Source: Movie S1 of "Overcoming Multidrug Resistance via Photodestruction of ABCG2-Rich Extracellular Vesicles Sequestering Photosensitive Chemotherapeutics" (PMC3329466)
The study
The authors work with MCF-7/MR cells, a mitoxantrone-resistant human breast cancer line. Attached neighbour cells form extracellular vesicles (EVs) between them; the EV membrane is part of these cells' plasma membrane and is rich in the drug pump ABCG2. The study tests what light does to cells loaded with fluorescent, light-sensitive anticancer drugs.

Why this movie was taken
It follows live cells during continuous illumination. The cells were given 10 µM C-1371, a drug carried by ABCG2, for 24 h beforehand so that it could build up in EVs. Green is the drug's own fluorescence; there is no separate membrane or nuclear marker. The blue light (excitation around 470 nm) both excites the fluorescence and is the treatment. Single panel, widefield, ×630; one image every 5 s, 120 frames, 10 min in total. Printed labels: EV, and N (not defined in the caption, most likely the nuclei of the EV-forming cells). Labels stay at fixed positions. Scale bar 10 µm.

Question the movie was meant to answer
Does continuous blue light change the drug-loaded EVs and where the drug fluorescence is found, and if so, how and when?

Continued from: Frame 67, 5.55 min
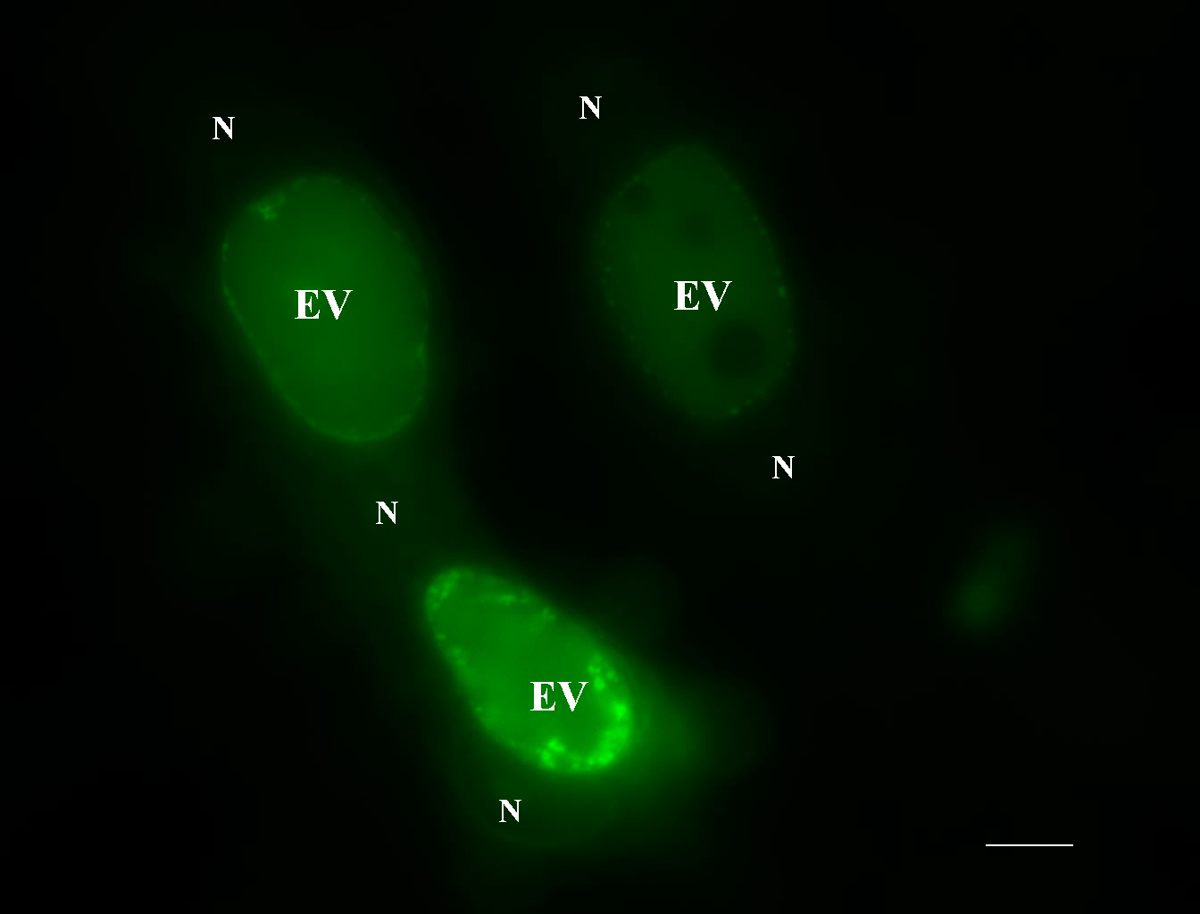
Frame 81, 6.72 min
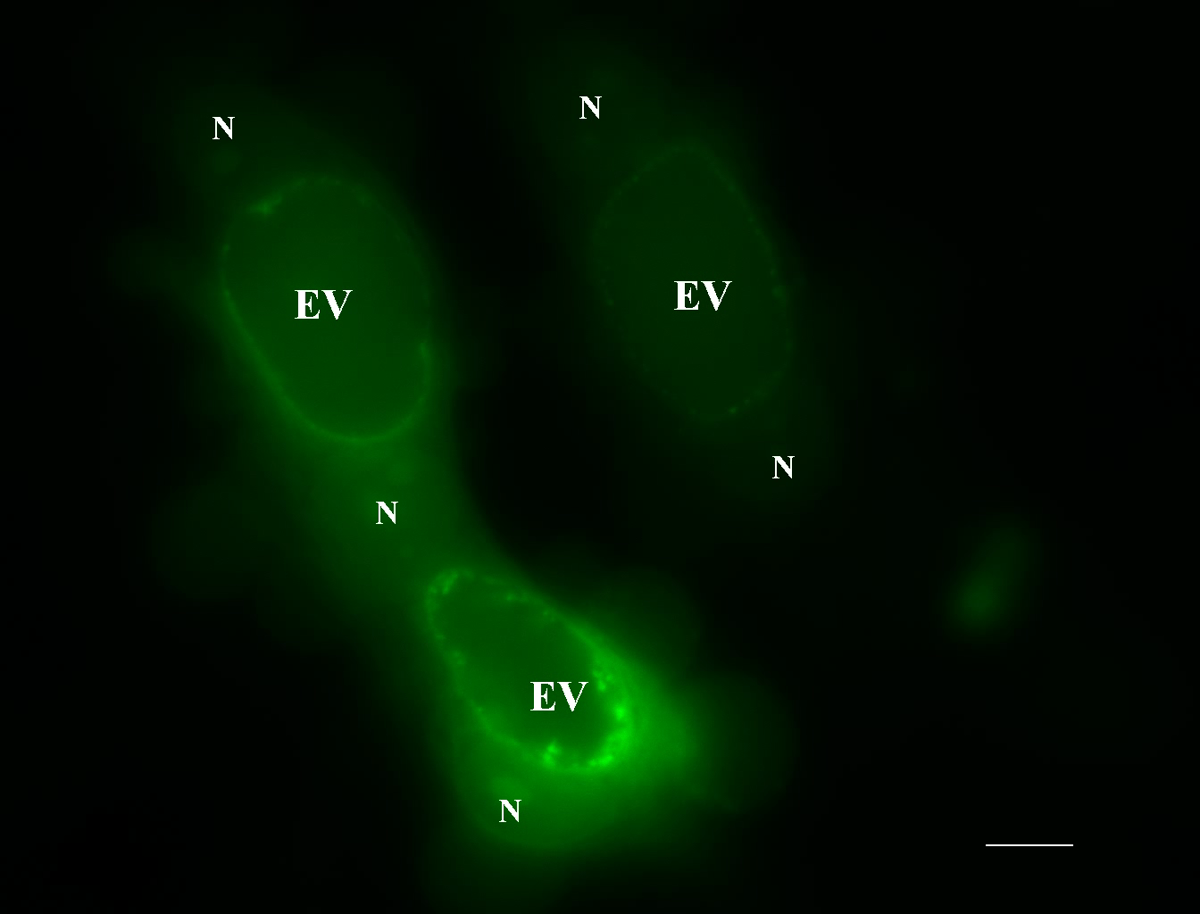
All three vesicles are now losing drug to the cells that formed them, and the gradient built up by pumping is collapsing or reversing. Around the most heavily loaded vesicle, the cytoplasm brightens steadily as the lumen dims. From about 6.0–6.2 min, the cytoplasm at its broad end outshines the lumen. Free diffusion alone would only equalise them, so the drug is probably binding nucleic acids or membranes inside the cells, and may fluoresce more strongly there. From about the same time, small rounded bodies near the presumed nuclei begin to stand out, perhaps nuclear binding.

The larger left vesicle and its neighbours reach about the same brightness. The right vesicle's surroundings nearly double, making the leakage I called uncertain at 5.55 min likely. Its dark spots vanish as the lumen fades and the largest spot itself brightens slightly, as cytoplasm taking up drug would. An isolated out-of-focus body gains only about 15%, so increased detection cannot explain this.

The outer domes keep growing. The one at the broad end advances several micrometres to almost 20 µm across, and further lobes appear along other cell edges. This growth supports true blebbing, with pressure driving weakly supported membrane outward. All vesicle outlines persist with drug-bearing rims, fitting permeabilisation without rupture.

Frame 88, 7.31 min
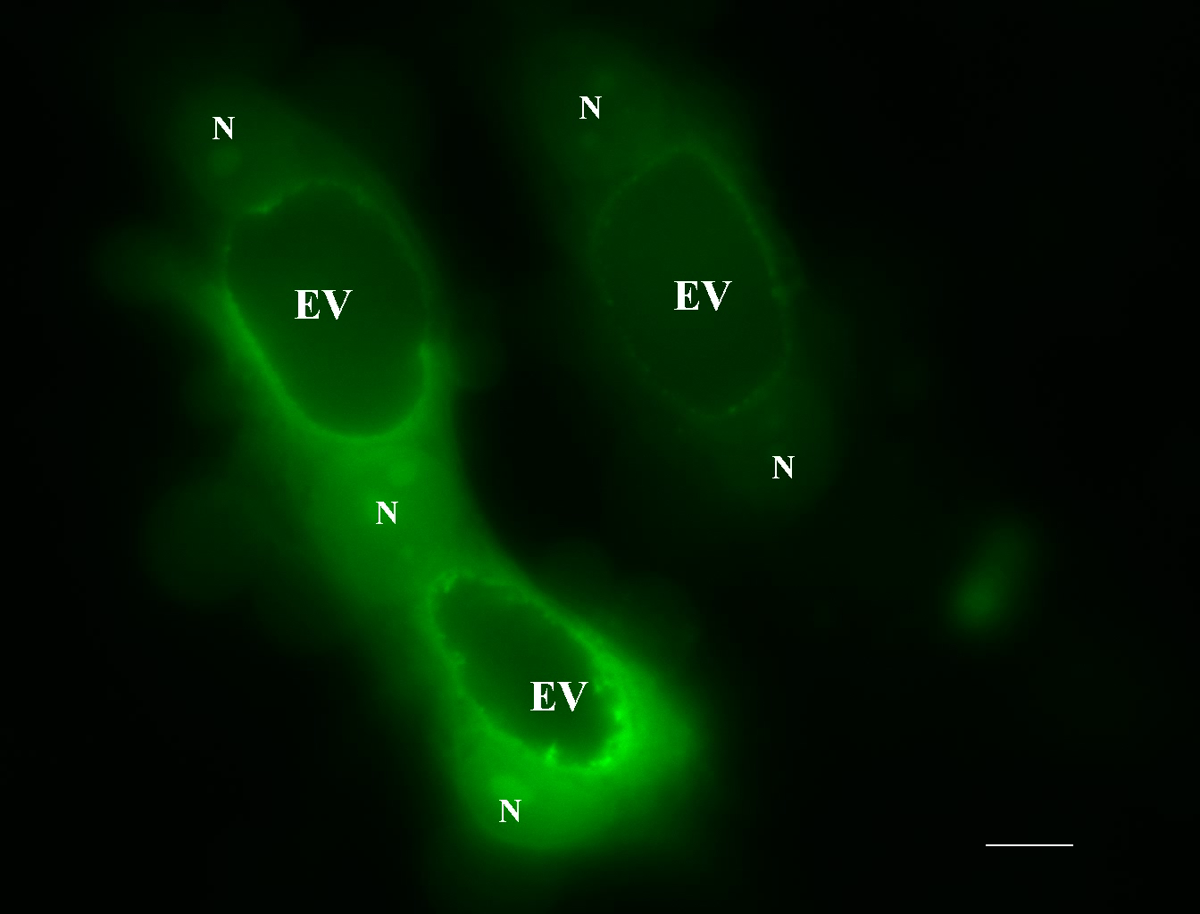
The cells now hold brighter drug fluorescence than the lumens they once filled, so the original distribution has inverted around the two left vesicles. The cytoplasm between them brightens by about 70% and clearly outshines the larger lumen from about 6.9–7.0 min. The right vesicle's surroundings gain as steeply and at one end just reach its lumen. The lumens no longer dim, and the larger left one even brightens by about a quarter. Light from cytoplasm above and below could add to it, but an isolated out-of-focus body also gains about a third, so part of this step may be shared imaging change. The cells gain about twice as much, so further uptake, or stronger fluorescence of bound drug, is still likely.

Small rounded bodies about 3 µm across sharpen in several presumed nuclei. They look like nucleoli, which suggests that drug has entered nuclei and bound nucleic acid there; this refines my nuclear-binding guess at 6.72 min. Whole nuclei are only faintly outlined.

The vesicles keep their outlines, still favouring permeabilisation over collapse. However, the large dome beside the most heavily loaded vesicle's broad end vanishes by 6.81 min, within about 5 s, while its neighbour persists. If it was a bleb, it probably burst or detached, since retraction is usually slower.

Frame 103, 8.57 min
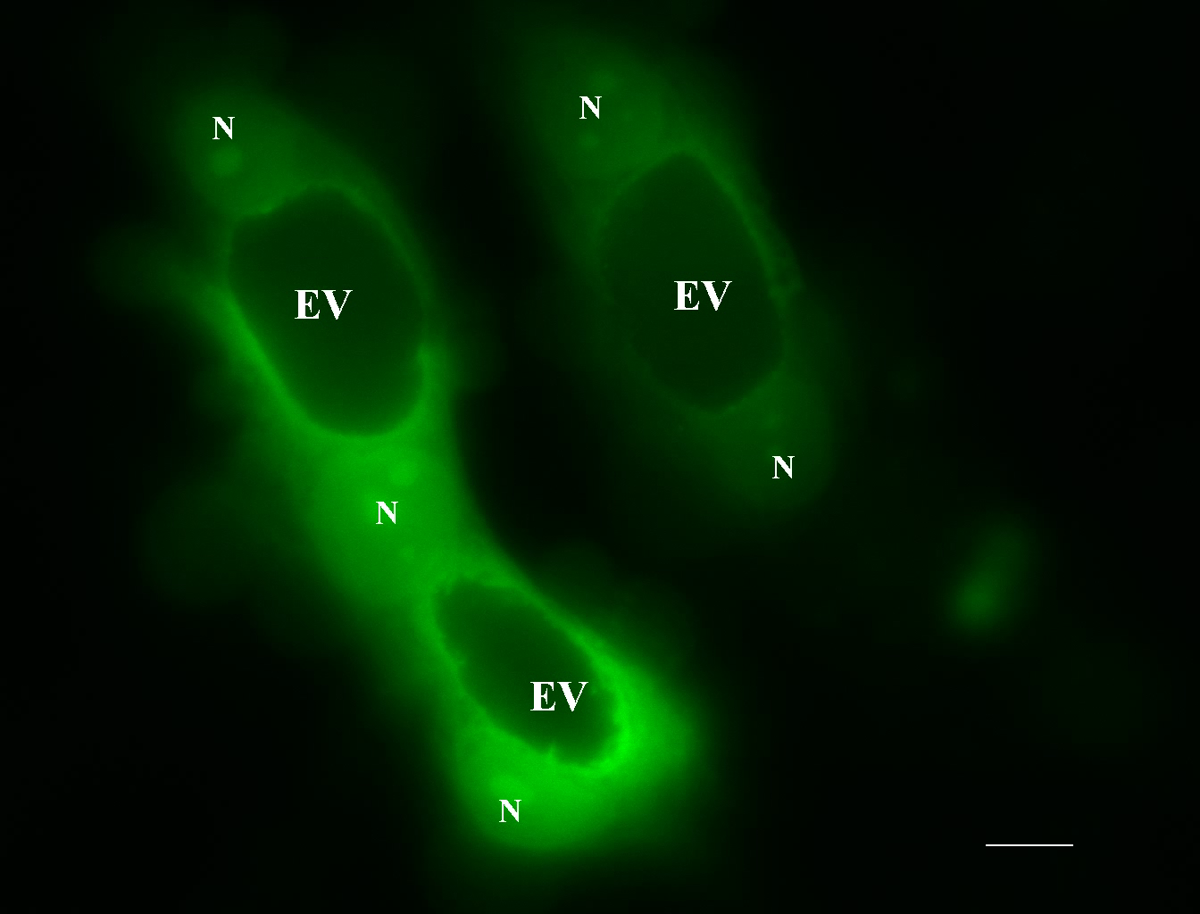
Drug fluorescence keeps accumulating in the cells, now their main visible compartment, and both cytoplasm and nuclei take part. Between the two left vesicles, the rounded outline of a nucleus becomes easier to see, enclosing an even brighter, nucleolus-like body. Yet this nucleus and the cytoplasm around it brighten almost in proportion, so drug is not visibly moving from one to the other there. The nucleus beyond the far end of the larger left vesicle does gain slightly on its cytoplasm, by under a tenth. Similar small bodies sharpen in other cells, including those beside the right vesicle. This supports nuclear entry and binding to nucleic acid, with at most modest preference for whole nuclei.

The lumens hold nearly steady or dim only slightly while the cells around them brighten, more slowly toward the end. The remaining rise may therefore come partly from drug redistributing within cells and fluorescing more once bound. The rims of all three vesicles lose most of their separate dots and patches; membrane-bound drug may be leaving or bleaching, although brighter cytoplasm also hides it.

The vesicles keep nearly the same outlines. They have lost drug retention without collapsing, which still favours permeabilisation, and nothing suggests that pumping is restoring the gradient.

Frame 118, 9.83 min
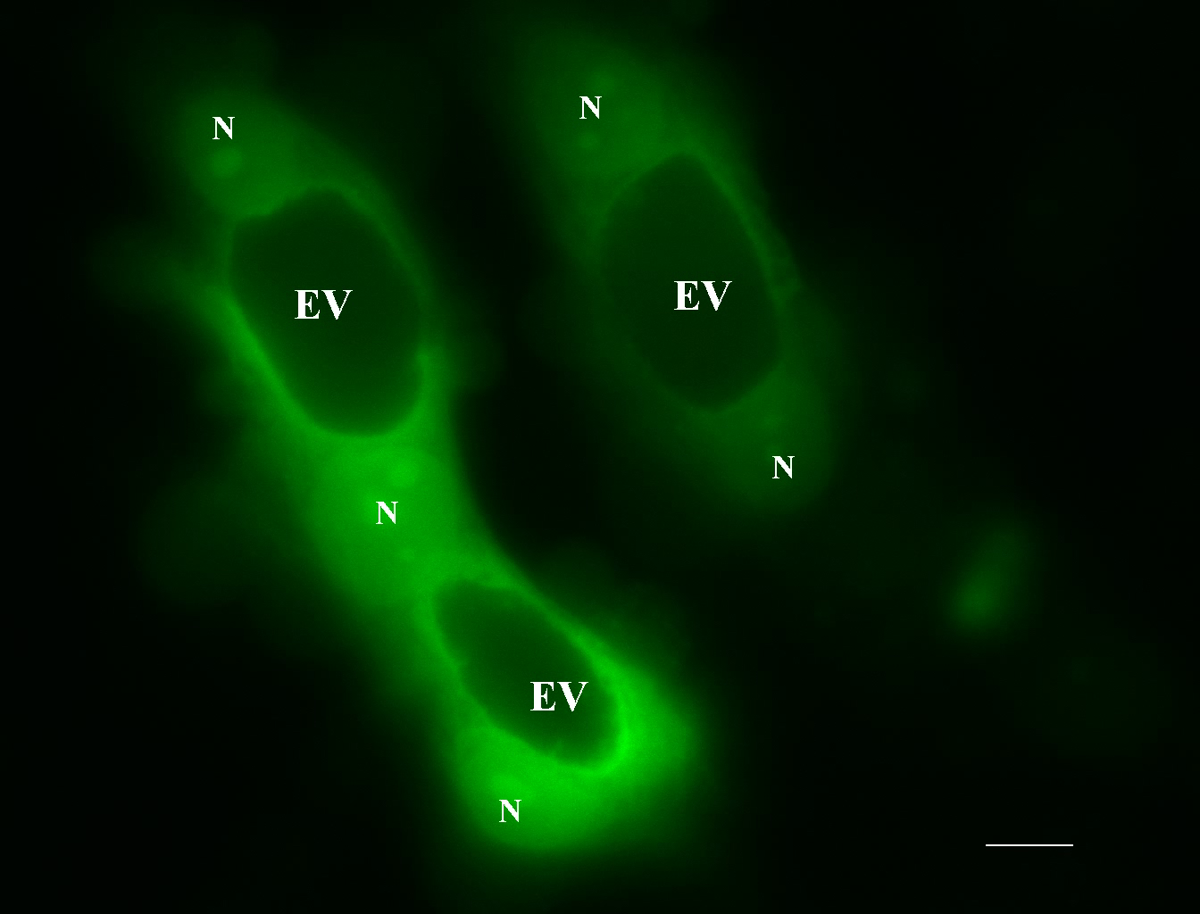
The drug's redistribution is approaching a plateau: the lumens stay dim, the cytoplasm around the two left vesicles changes by only a few percent, and cells beside the right vesicle still gain slightly. Nuclei have largely stopped gaining on their cytoplasm. The nucleus beyond the far end of the larger left vesicle is outlined around its nucleolus-like body, much as its neighbour is, but its brightness relative to the cytoplasm barely rises. The equivalent bodies beside the right vesicle persist. Nucleic acid binding therefore looks likely in several cells and close to balance, though no DNA marker confirms it.

The most heavily loaded vesicle's scalloped border becomes smoother, mainly between about 8.7 and 9.4 min, with little change in overall size. Its membrane folds or microvilli may be flattening as the underlying actin weakens, or slight swelling may be taking up slack; a small focus drift could contribute.

All three vesicles thus end this interval as recognisable but leaky compartments. The delayed transfer from lumen to cell fits light-driven membrane damage by the drug, but reactive oxygen and the separate effects of light and drug remain untested here.

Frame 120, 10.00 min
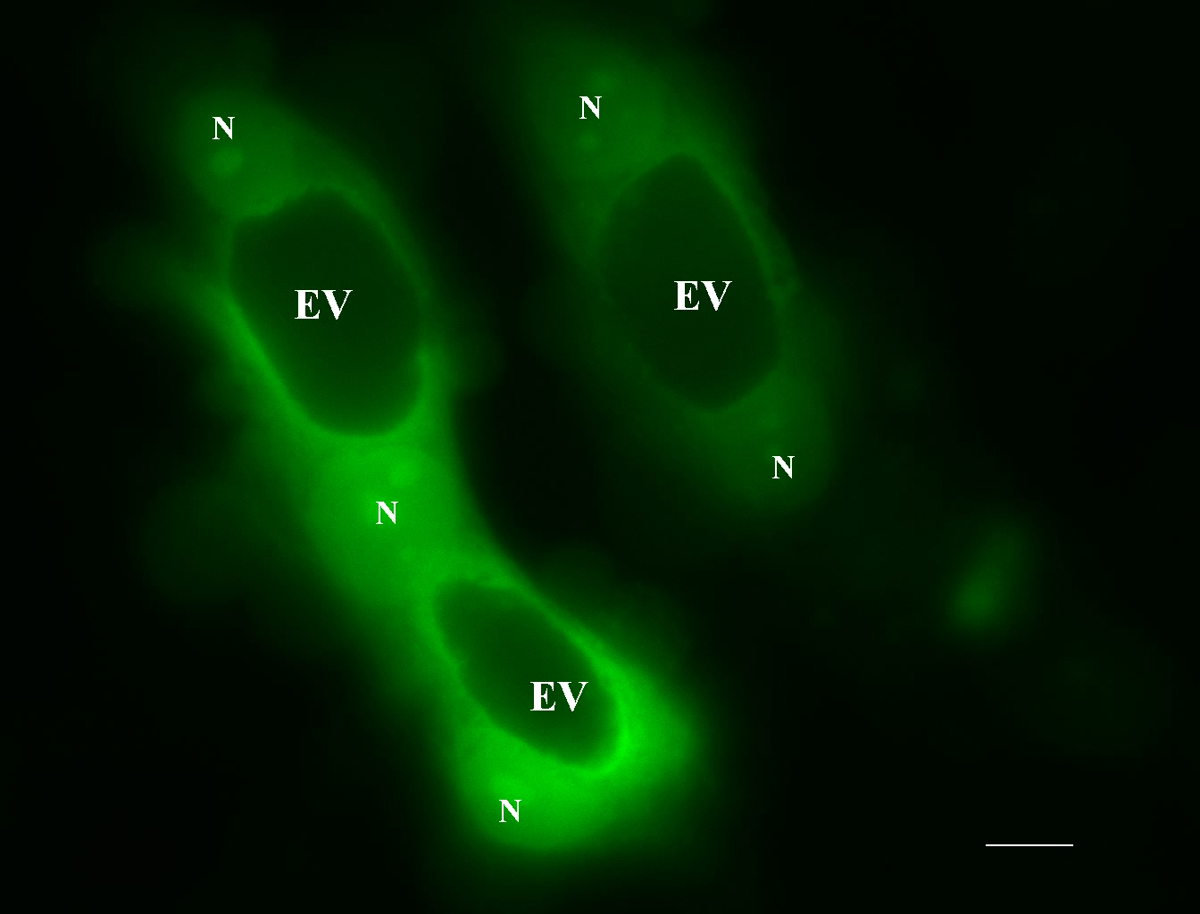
The cells end the recording in the state they had already reached: over these last 10 s the drug does not measurably shift between compartments. The lumens stay dim with intact outlines, the surrounding cells stay brighter, and the nucleolus-like bodies persist. The nucleus between the two left vesicles may be marginally better defined, and tiny projections on the most heavily loaded vesicle's border look fainter, but both differences are too small to separate from focus change.

This stability suggests that drug release and binding inside the cells are near balance with bleaching, although 10 s is too short to prove a steady state. No vesicle has refilled or collapsed, so lost retention still fits lasting permeabilisation. Whether ABCG2 itself was damaged, or simply cannot outpace the leak, and whether the cells survive, remains open.

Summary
Neighbouring resistant cells enclose sealed lumens. From other work, ABCG2 in the surrounding membrane pumps drug into them (PMC3025911), so retention needs both pumping and an intact barrier. At 0.00 min, C-1371 filled three vesicles and the cells were nearly dark. Within 25 s of illumination, drug in or beside the membrane brightened. By 1–2 min, the larger left and most loaded vesicles had contracted, and cytoplasm had brightened everywhere temporarily, then faded; an isolated body did so too, so this early rise need not be leakage. Lumen signals rose and fell at different times, probably through photoproducts, relieved self-quenching and bleaching, so brightness did not track drug content simply. From about 3.0 min, round dark spots, possibly blebs, grew in the right vesicle. At 4.45 min the cells were still dark. From about 4.6–5.1 min, cytoplasm beside all three vesicles turned upward, most abruptly beside the most loaded one at about 5.0–5.1 min, when bleb-like domes also became visible on its cells' outer edge. One grew to almost 20 µm and vanished within 5 s at about 6.8 min. By about 7.3 min the distribution had inverted around the two left vesicles, and nucleolus-like bodies and nuclear outlines became clear as nuclei and cytoplasm brightened together. The vesicles stayed recognisable, fitting membrane permeabilisation without collapse.

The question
Yes: during continuous blue light, drug fluorescence moves from the vesicles to the surrounding cells, and the vesicles lose retention without visibly bursting. The change is delayed: the lumens dominate at 0.00–4.45 min, cytoplasm gains signal from about 5 min, and around the two left vesicles cells outshine the lumens at 7.31 and 10.00 min. Bleaching alone cannot explain that gain; a shared imaging change may add to it near 7 min, but the cells gain far more than an isolated body. The movie answers where and when clearly, but how only partly. Membrane damage by excited drug is a plausible inference, and related imidazoacridinones do make reactive oxygen in light (PMC4459871); reactive oxygen, membrane integrity and pump activity were not measured here. There is no dark or drug-free control, and brightness cannot be converted to drug amount.

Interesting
1. Cytoplasmic signal starts to rise within about half a minute beside all three vesicles despite very unequal loading. Cumulative light dose, or exhaustion of a shared protective capacity, may matter more than lumen drug content. Confidence is low with three vesicles, two of them sharing a neighbouring cell. Vary light intensity and drug load separately, with antioxidants and an inert lumen tracer.

2. Round dark spots grow in the right vesicle before its cells brighten, and domes later swell on the outer edges of cells, one vanishing within 5 s. Both may be blebs from detached cortex, inward ones being an early sign of damage. The shapes are clear, their identity and any causal link to leakage uncertain. Image membrane and actin markers in 3D, and test myosin inhibition.

3. Nucleolus-like bodies become visible from about 6 min and then brighten nearly in step with nuclei and cytoplasm. Drug may bind RNA or DNA there, possibly disturbing ribosome production. The companion movie of another resistant line shows similar bright bodies in its nuclei. Nuclear entry is likely, nucleolar binding moderately so. Use DNA and nucleolar markers, RNase on fixed cells, and rRNA synthesis assays with light-only and drug-only controls.

